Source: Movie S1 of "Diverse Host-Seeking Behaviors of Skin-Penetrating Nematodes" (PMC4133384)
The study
The authors compare movement, nictation and responses to heat and odours in infective juveniles (IJs, the developmentally arrested third larval stage that infects hosts) of several parasitic nematodes, including the human parasite Strongyloides stercoralis and the rat parasite Strongyloides ratti.

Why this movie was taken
It is an example of the mechanical stimulation test, in which movement is recorded before and after touch. It shows one S. ratti IJ (the paper's strain is ED321, passaged in rats) on an agar chemotaxis plate, filmed with a digital camera on a stereomicroscope. There is no fluorescent marker; the worm appears dark on a pale round field. Single panel. In the described protocol, IJs acclimate for 10 min, baseline movement is recorded for about 15 s, the plate lid is removed, the IJ is gently agitated with a worm pick, and movement is recorded for about 30 s more. No clock or scale bar is printed, and the exact moment of touch in this file is not stated.

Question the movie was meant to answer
Does the movement of a S. ratti IJ, including its crawling speed, differ before and after mechanical stimulation, and if so how?

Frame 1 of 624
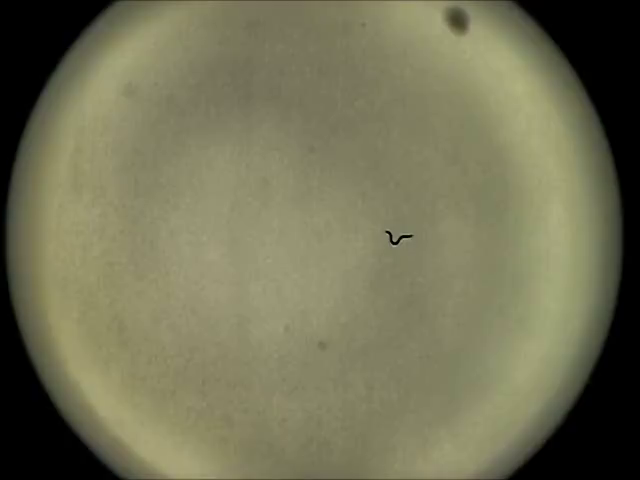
This is a single infective juvenile of *S. ratti*, the arrested third-stage larva that must find a rat and enter through its skin. It does not feed, so movement spends stored reserves, mainly lipid in other nematode infective larvae. Nematodes crawl by contracting dorsal and ventral body-wall muscles in alternation, under motor neuron control. The pressurised body and elastic cuticle resist shortening, so contraction becomes bending, and waves of bending passed along the body push against the surface film on the agar.

The experiment probes how touch feeds into that motor circuit. In *C. elegans*, touch receptor neurons signal through command interneurons to trigger escape forward or backward; a related circuit probably works here, but this movie cannot show the neurons. A larva might speed up, reverse, turn or pause when touched, and a faster crawl could serve escape or host contact.

Now the larva lies alone on open agar with no pick in view, consistent with the baseline period before touch. Its body holds one deep bend and a shallower curve toward a nearly straight end, so the muscles are probably contracted unevenly along its length, as in a crawling worm. One posture cannot tell active crawling from a pause, nor identify head from tail.

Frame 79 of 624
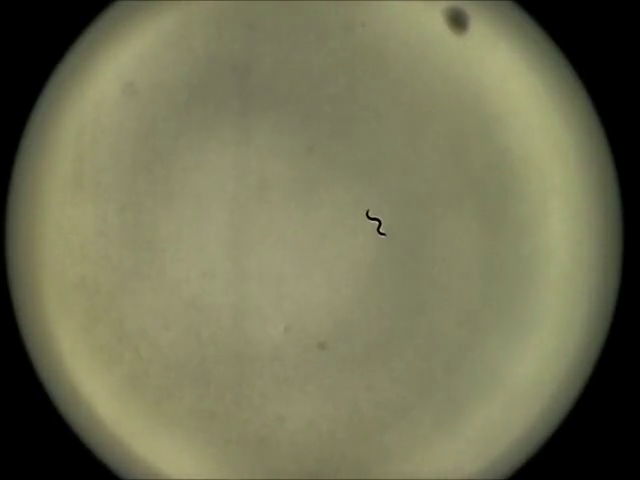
The larva is actively crawling before any touch, so its motor circuit runs spontaneously and the baseline is not a pause. The same end leads throughout, probably the head, which would make this forward crawling. That end swings from side to side, and each swing starts a new bend that the rest of the body follows. The deep bend near the front at the start stays almost fixed on the agar while the body threads through it, until it lies close to the trailing end. Relative to the body, the wave therefore travels backward with little slip, as expected if each muscle segment contracts in turn and the agar's surface film resists sideways motion.

The larva advances about three-quarters of a body length and veers gradually without reversing, as the leading end biases its swings to one side. With no pick in view, this is probably spontaneous steering during search, though an undetected cue is possible.

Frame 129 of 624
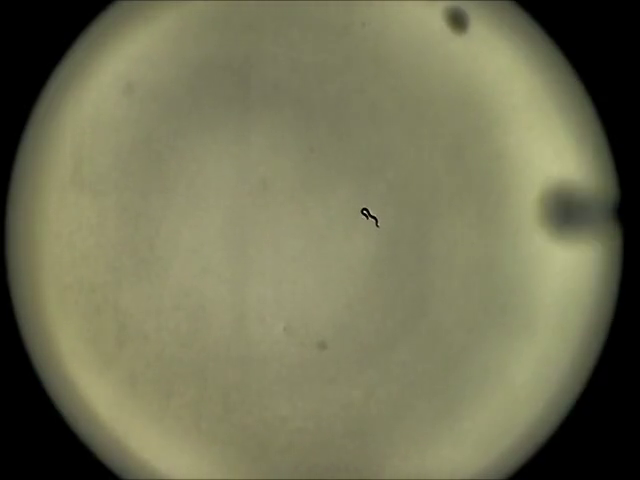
The larva is making a sharp turn, and touch has not caused it. Its leading end first continues the usual side-to-side swings, then keeps bending to one side until it curls back against the front of the body and forms a small loop. As the pick comes into view, the end slides back alongside the body and the loop lengthens. The pick is still blurred, well above the agar and many body lengths away.

Muscles on one side of the front are probably contracting strongly while the opposite side relaxes, folding the body much as in the omega turns of *C. elegans*. Those often follow a reversal, but none is visible here. The trailing end creeps forward by about a third of a body length, mostly early on, so forward travel slows as the front reorients.

The turn may be spontaneous, part of local search. Lid removal could also have contributed through air movement, vibration or exhaled carbon dioxide, so this stretch is not a clean baseline.

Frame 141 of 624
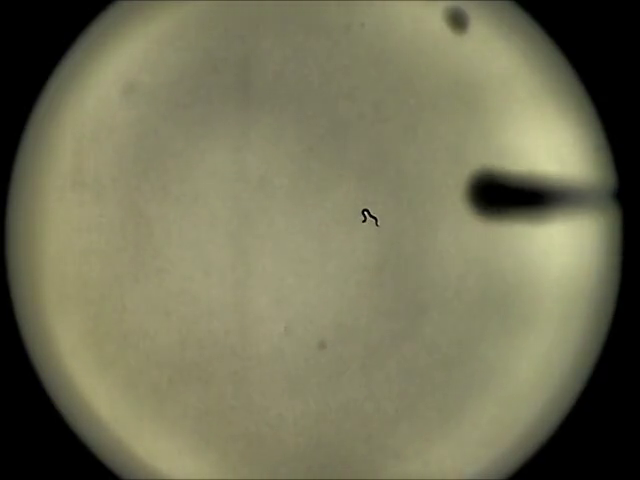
The larva is now opening out of its sharp turn, still without being touched. The leading end, which had folded back beside the body, swings away from it, so the closed loop becomes an open hook pointing well off the original heading. The bend behind it persists and the trailing end hardly moves, so this is mainly reorientation of the front, with little forward travel.

The muscles that made the tight fold are probably relaxing at the front while those on the opposite side contract, starting the next bend. In *C. elegans*, a similar uncoiling completes an omega turn and lets the worm crawl off in a new direction, but that departure is not yet visible here.

The pick moves nearer and sharpens, but it remains out of focus and roughly three body lengths away. The uncoiling is most simply the continuation of the turn already under way, although air movement or vibration could still contribute. It should not be counted as a touch response.

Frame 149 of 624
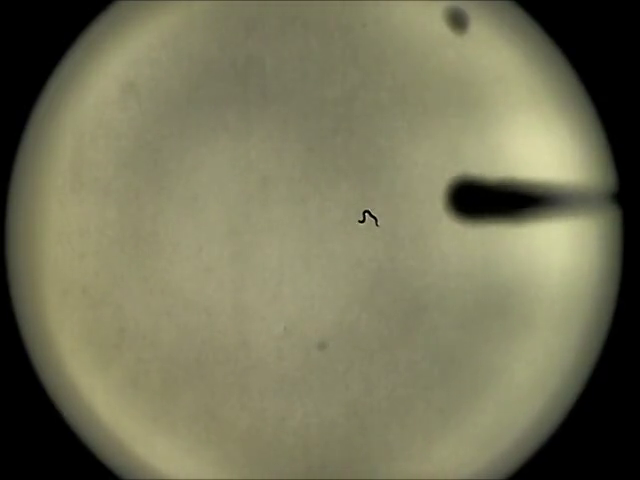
The larva continues to unwind from its sharp turn, and its front is now starting a bend in the opposite direction. The leading end swings farther from the body, widening the arch behind it, and its tip curves outward against the sense of that arch. This supports the earlier suggestion that muscles opposite the fold are taking over at the front, restoring the side-to-side alternation that drives crawling.

The rest of the body has not yet followed. The arch holds its place and the trailing end barely moves, so the larva gains little ground. Probably the new bend has only begun at the front and has not yet travelled backward to produce thrust.

The front now extends away from the pick, which is still out of focus and a little over two body lengths from the trailing end. This need not be avoidance, because the swing was already under way, and there is still no sign of contact.

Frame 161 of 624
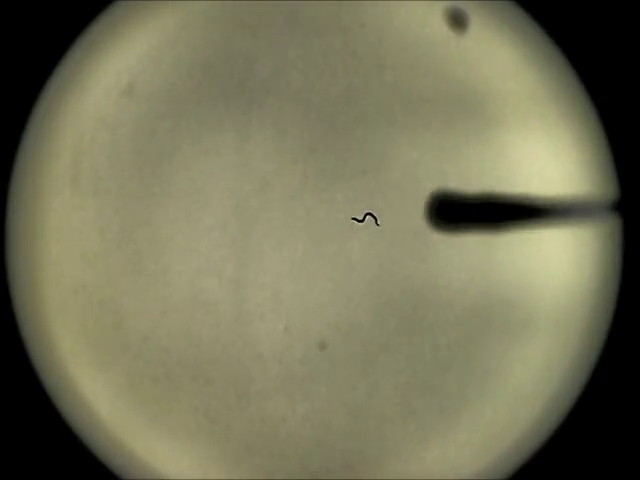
The larva has nearly finished uncoiling and is restoring the alternating bends of a crawling posture, again without contact. Its front stretches out on the new heading, mostly late in this interval, and the outward curve first seen at the tip now forms a shallow bend along the front. This supports the earlier suggestion that muscles opposite the fold have taken over there.

The old arch flattens but stays in place, and the trailing end hardly moves. The front therefore gains ground mainly because the body unbends, probably as the strong contraction in the arch eases. Sustained crawling would need these bends to travel along the body and draw the rear forward, which is not yet visible.

The pick, still blurred, is now about one and a half body lengths from the trailing end. The front's late extension away from it could include a response to air movement or vibration, but the turn's completion explains it without one.

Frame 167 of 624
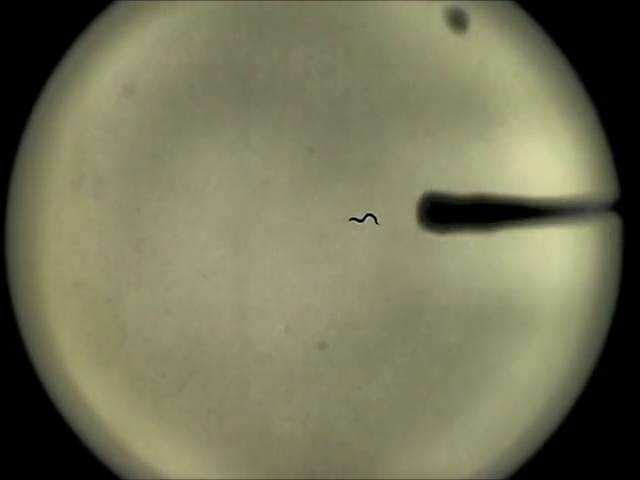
The larva is extending its front a little farther along the new heading and re-forming a crawling wave, still without contact. The leading end gains less than a tenth of a body length, while the trailing end stays almost in place and the arch flattens slightly. Most of this small gain therefore still comes from the body unbending, as contraction in the arch probably eases, rather than from a full propulsive wave.

The leading tip now appears to curve back slightly, ahead of the shallow bend formed during uncoiling. If so, the muscles at the front are switching sides again, as expected when rhythmic alternation resumes after a turn, but the curve is too small to be sure.

The pick is now roughly one body length behind the trailing end and still out of focus. The larva shows no sudden acceleration, reversal or withdrawal as it nears, so this slow extension is best read as the end of the turn, not a touch response.

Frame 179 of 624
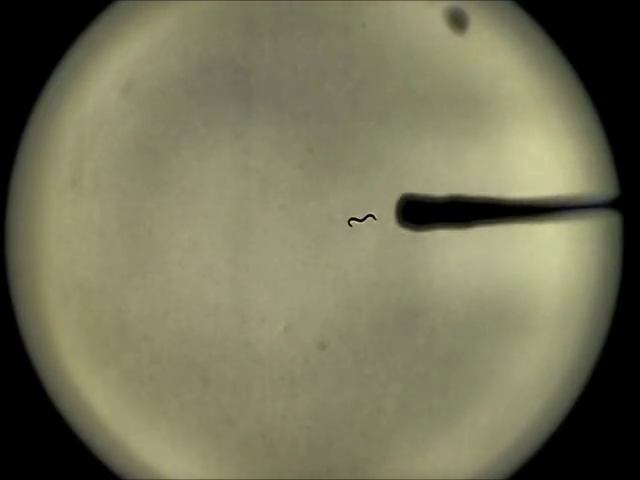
The larva is now resuming wave-driven crawling, and its rear is beginning to follow the front, still without being touched. The leading end curls clearly to one side, confirming the slight tip curvature suspected earlier: muscles at the front have switched sides again and started a new bend in the same sense as the old arch. The intervening opposite bend now lies farther back along the body.

The old arch shrinks toward the rear as the trailing end draws up into it, moving about a tenth of a body length. Unlike the earlier uncoiling, this fits a wave passing backward along the body and generating thrust, though the leading end gains little net ground because it is mostly swinging sideways.

The pick is now a little over half a body length behind the trailing end, clearer but still blurred and probably above the agar. The rear's movement away from it is slight and fits the resuming rhythm, so it is not evidence of escape.

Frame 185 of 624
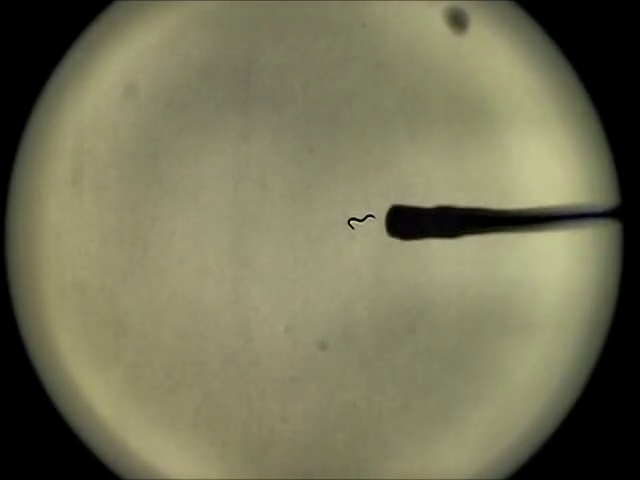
The larva continues its crawling rhythm, still untouched. The bend at its front deepens into a clear hook as the leading tip swings farther to one side, so muscles on that side are probably still shortening while their opposites relax. The trailing end draws up only slightly, by less than a tenth of a body length, in keeping with the slow backward-passing wave described before. The front gains almost no ground because its movement is mostly sideways.

The pick drops closer late in the interval and comes into sharper focus, probably near the agar surface, leaving a gap of about a third of a body length behind the trailing end. The front was already curling before that approach, and no abrupt withdrawal or acceleration follows in the short time visible. The hook is therefore best read as the next swing of the ongoing rhythm, not a response to touch.

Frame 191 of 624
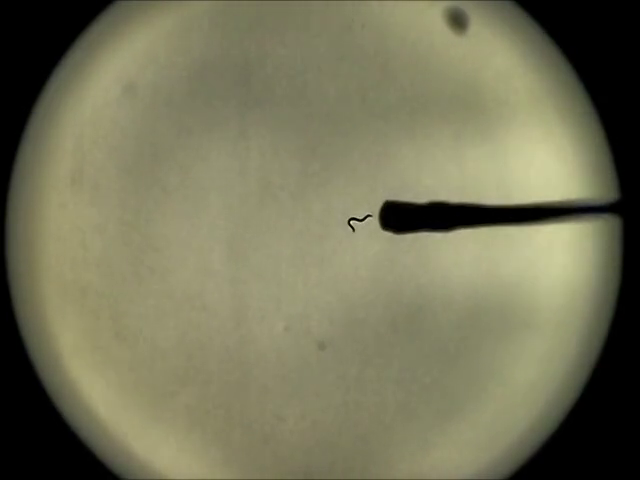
The larva keeps crawling at an unhurried pace, and its rear again follows the front without being touched. The trailing end draws up steadily by about a tenth of a body length, while the leading tip pushes slightly farther out along the sideways heading set by the hook. The bend behind the tip holds nearly the same place on the agar, so the body is probably beginning to thread through it, as it did during baseline crawling. This fits a contraction wave passing backward and generating thrust, rather than the earlier unbending in place.

The tip now curls back less tightly than before, perhaps because muscles on the opposite side are starting the next swing, though the change is small.

The pick, now fairly sharp, closes to about a quarter of a body length behind the trailing end, but a gap remains. The rear retreats from it with no jerk or clear acceleration, so the ongoing crawl explains the movement without a touch response.

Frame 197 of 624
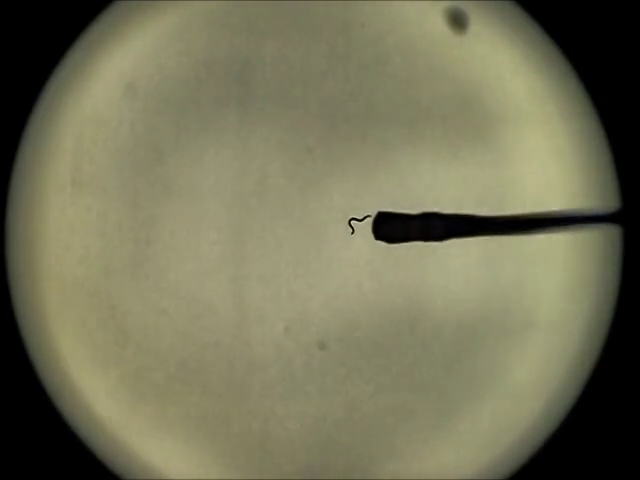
The larva carries on with its crawling wave, and the pick has almost reached its rear. The leading tip pushes about a tenth of a body length farther along its sideways heading and uncurls a little more. This supports the earlier suggestion that muscles opposite the hook are starting the next swing. The trailing end shifts only slightly, so the rear is not pulling away.

The pick narrows the gap to less than a tenth of a body length, mostly in one step late in the interval. The larva's front changes no more at that step than in its neighbouring strokes, so the near approach evokes no burst of speed. Contact with the tail end, or indirect pressure through the agar's surface film, is now possible but cannot be resolved. No reversal, withdrawal or coil follows, so either touch has not occurred or any response has yet to develop.

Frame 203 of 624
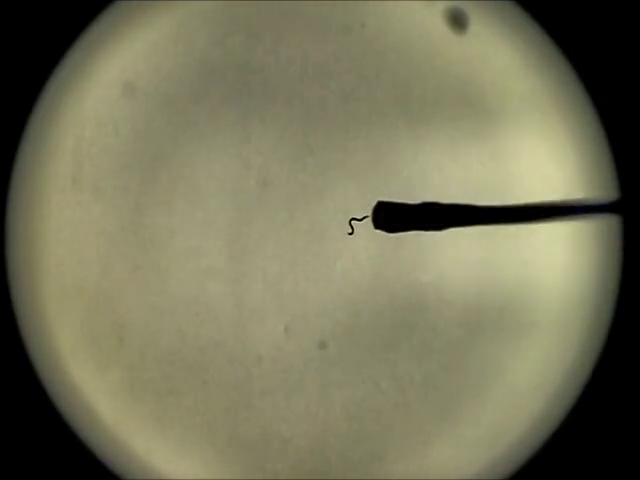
The larva starts its next crawling swing, with still no clear sign that it has been touched. Its leading tip, which had been uncurling from the hook, now bends slightly the other way, giving the front a tighter S shape. This supports the earlier suggestion that muscles opposite the hook were taking over, so side-to-side alternation at the front continues. The trailing end draws forward by less than a tenth of a body length, as expected if older bends are still passing backward and producing thrust.

The pick slides sideways behind the tail by roughly a third of a body length, but the tail is not dragged with it and a narrow gap remains. Firm contact is therefore unlikely, although a brief light touch or a disturbance of the agar's surface film could go unseen. The tail's small advance shows no jerk, and no reversal or coil appears, so the ongoing rhythm explains the movement better than an escape response.

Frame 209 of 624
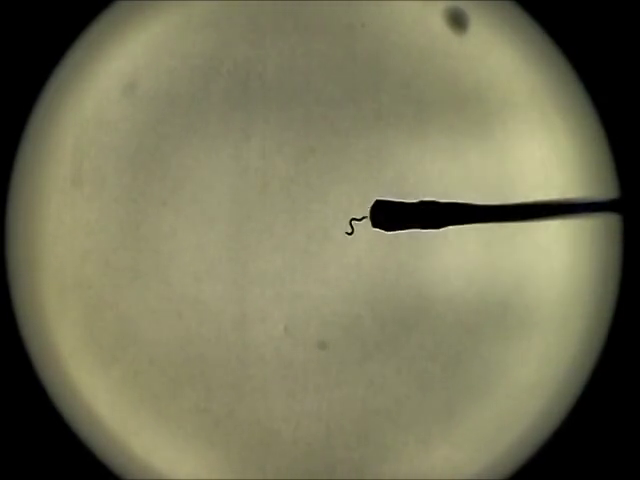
The larva may now have received its first touch, at the tail, but its crawling rhythm carries on. The pick advances until its edge meets or overlaps the tail tip, then backs off by a sliver, with the tail left free beside it. This is the closest approach so far, though in this top-down view the pick could still be passing just above the tail without pressing on it.

Around that moment the whole body shifts forward by less than a tenth of its length, and the leading tip bends a little farther in the new direction, strengthening the S shape. Both changes fit the swing already under way. In *C. elegans*, touch to the rear typically drives faster forward movement through posterior touch neurons and forward command interneurons. A similar response here would add to the existing motion and be hard to separate so soon. The small forward step could be its beginning, an ordinary stroke, or a slight push, and no reversal or coil follows.

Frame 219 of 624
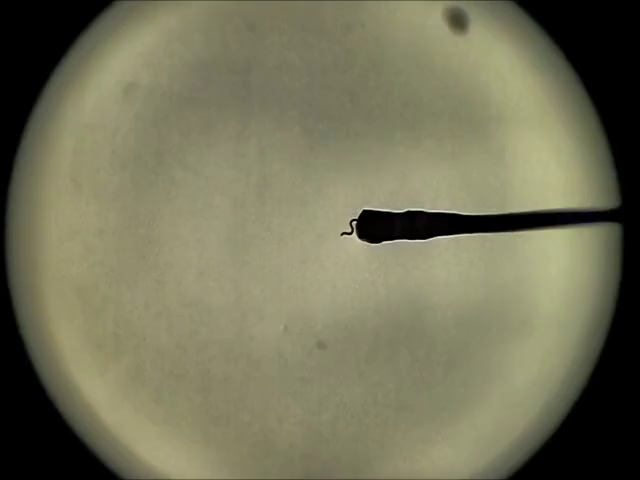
The larva is now very probably being touched at its rear, and it keeps going forward. The pick advances by roughly a third of a body length into the space the tail occupied, meeting the tail early and staying against it with no visible gap. The rear part of the body becomes steeper and more compressed, and the tail tip may be hidden under the pick, so some of this change is probably passive pushing or covering rather than muscle contraction.

The leading tip extends away from the pick by about a tenth of a body length, with slightly larger steps toward the end, and its bend continues the swing already under way. If posterior touch neurons feed forward command interneurons here as in *C. elegans*, faster forward crawling would be expected, and this small gain could be its onset. A push from behind or the ordinary stroke explains it equally well. No reversal or coil appears, so the clearer test will be speed once the larva is free of the pick.

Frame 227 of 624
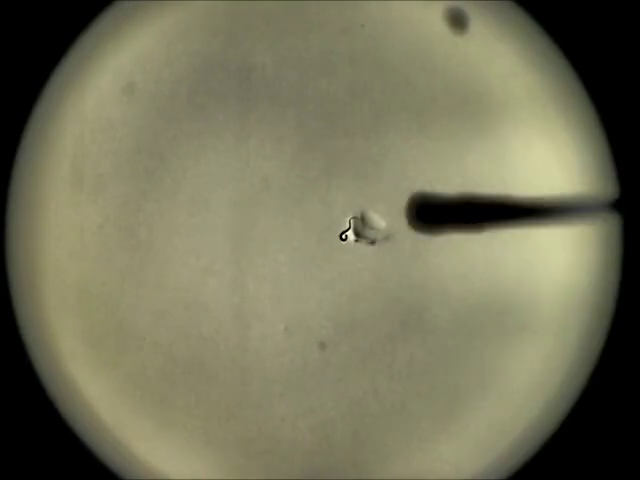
The larva has now clearly been touched, and its first visible reaction is to curl its front rather than speed forward. The pick advances over its rear and middle, then lifts away, leaving dented agar that confirms a firm press. As the pick moves in, the leading tip quickly bends to one side, then keeps curling into a tight, nearly closed loop, gaining no forward ground.

The first bend could be partly a push from behind. The curl tightens while the pick is almost still, however, and remains after it lifts, so muscles on one side of the front are probably contracting actively. A press this broad could excite touch neurons along much of the body, and in *C. elegans* conflicting front and rear inputs drive opposing commands, which might explain curling without travel. An exaggerated ordinary swing remains possible.

The damaged agar around the rear may also hinder its crawling, so any slow start need not be a neural pause.

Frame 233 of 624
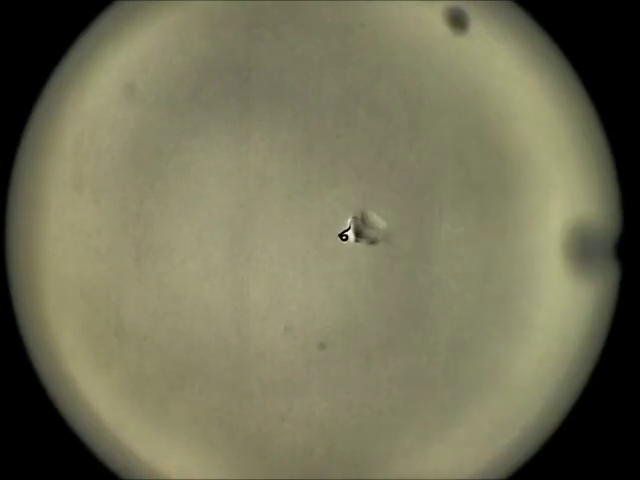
The larva tightens its curl after the pick has gone and is probably starting to thread through it, so its own muscles now sustain the turn. The loop closes until the leading end meets the body behind it. A small point then protrudes on the outer side of that crossing, so the leading end is probably pushing across the body rather than stopping against it. At the same moment the stretch reaching back to the dented agar shortens by nearly a fifth of a body length, as if the rear were being drawn out of the groove and into the loop. Both changes fit forward crawling around a very tight bend, with muscles on the inside of the loop still strongly contracted. The groove partly hides the rear, so this forward gain is provisional.

This weakens the idea that the curl was only a push from behind. It could be a touch-evoked turn: in the omega turns that end some *C. elegans* escapes, the head slides along the body as the sharp bend passes backward [PMC3614513]. The larva made a similar loop before contact, however, so the turn alone does not prove a response. No reversal is visible.

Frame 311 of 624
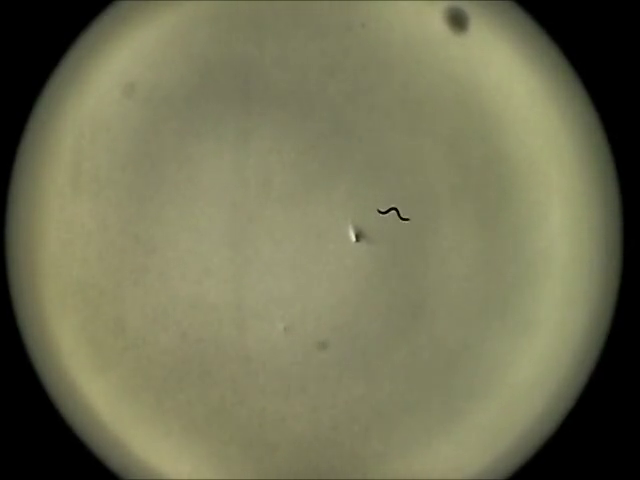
The larva has completed a tight omega-like turn and now runs forward, its first sustained travel since the touch. The leading end crosses over the body, hooks back and stretches out beside the dented agar, while the rest of the body feeds through the coil and the tail leaves it last. The same end therefore leads before and after the turn, so this is forward crawling rather than a reversal. The new heading is roughly opposite to the earlier one, as after touch-evoked omega turns in *C. elegans* [PMC3614513], though those usually follow a reversal and none is visible here.

Once clear of the coil the larva covers about one body length in the second half of the interval, close to three times its baseline speed. Its side-to-side cycle now takes about 20 frames, against about 45 at baseline, and its bends are a little shallower. The motor circuit is thus generating waves at about twice the rate, which accounts for most of the extra speed.

This speed-up with the pick gone supports a touch-evoked response rather than passive pushing. The new path leads back past the touched spot, so it is not simple flight from it.

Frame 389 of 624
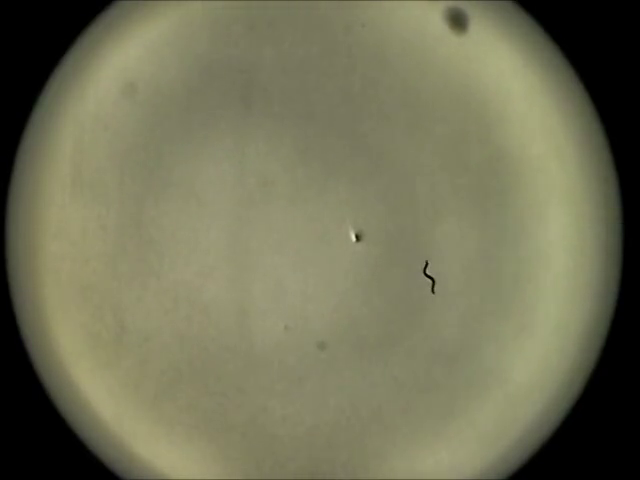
The larva sustains its faster crawling well after the touch, which strengthens the case for a lasting change in its motor state. It travels about two body lengths, against about three-quarters over the same number of baseline frames, or roughly 2.7 times the baseline speed, though one animal gives only one example. The gain comes mainly from rhythm: the side-to-side cycle stays near 20 frames, less than half its baseline duration. Each cycle also carries the larva slightly farther, about half a body length, as expected from its shallower bends.

The same end leads throughout. Early on it swings strongly to one side and the body follows through the bend, turning the larva by more than half a right angle with no coil or reversal. Travel is a little slower through the turn, then quicker along the straighter path.

Touch-activated neurons probably left the forward circuit more excitable. In *C. elegans*, mechanical stimulation raises forward speed for a minute or two through neuropeptides released by touch neurons [PMC6162336]; a similar signal could act here, but this movie cannot show it. The larva is now moving away from the dented agar, so the run disperses it even though it first led past that spot.

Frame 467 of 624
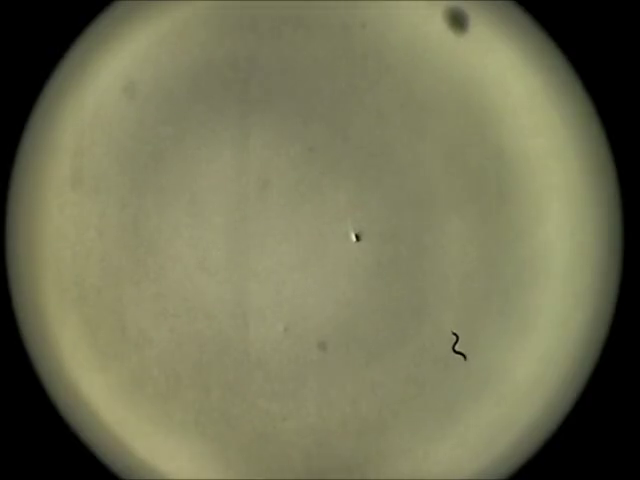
The larva holds its fast forward run with little sign yet of slowing, so its raised motor state outlasts the touch by a long stretch. It covers about two body lengths again, nearly three times the baseline distance over the same number of frames, with no pause, reversal or coil. Its side-to-side cycle lengthens only slightly, from about 20 frames to about 22 or 23, which is still close to twice the baseline rate.

The front's swings alternate regularly between sides, and the bends follow along the body. These swings now roughly balance, so the path is nearly straight, unlike the veering baseline and the turn earlier in this run. The larva ends nearly four body lengths from the dented agar. Forward command neurons probably remain excited while turning is suppressed, which would favour dispersal over local search.

Touch is the likeliest trigger, but the lid was also removed, so air movement or breath could be helping sustain the speed.

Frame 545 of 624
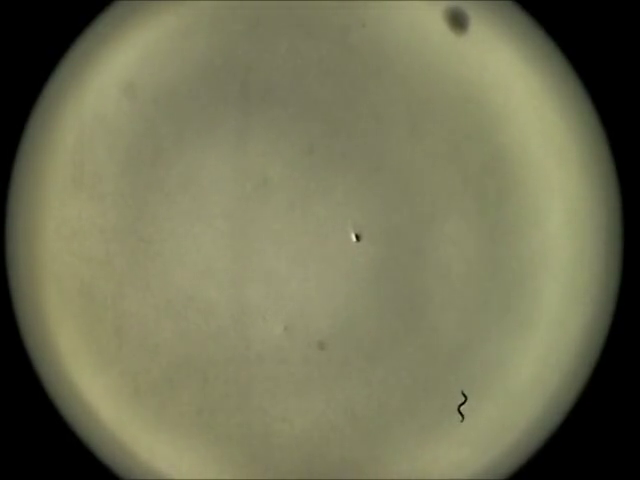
The larva keeps running forward, but its raised motor state is now easing. It covers a little over one and a half body lengths, compared with about two in each of the previous two stretches of equal length, and its smallest advance comes at the end. It still goes a little over twice as far as at baseline. The side-to-side cycle lengthens step by step, from about 23 frames to about 30, while each cycle carries the larva much the same distance as before. The slowing therefore reflects a falling wave rate, and its steady course makes ordinary stroke-to-stroke variation an unlikely explanation.

The same end leads, and the bends keep alternating in a regular S-shaped wave with no pause, reversal or coil, so the motor pattern has not switched. The path curves gently to one side, probably from slightly unequal head swings, and ends a little over five body lengths from the dented agar.

Touch-driven excitation of the forward circuit is probably fading, which would spare the reserves of a larva that cannot feed. Fatigue or local differences in the agar's surface film could also slow it.

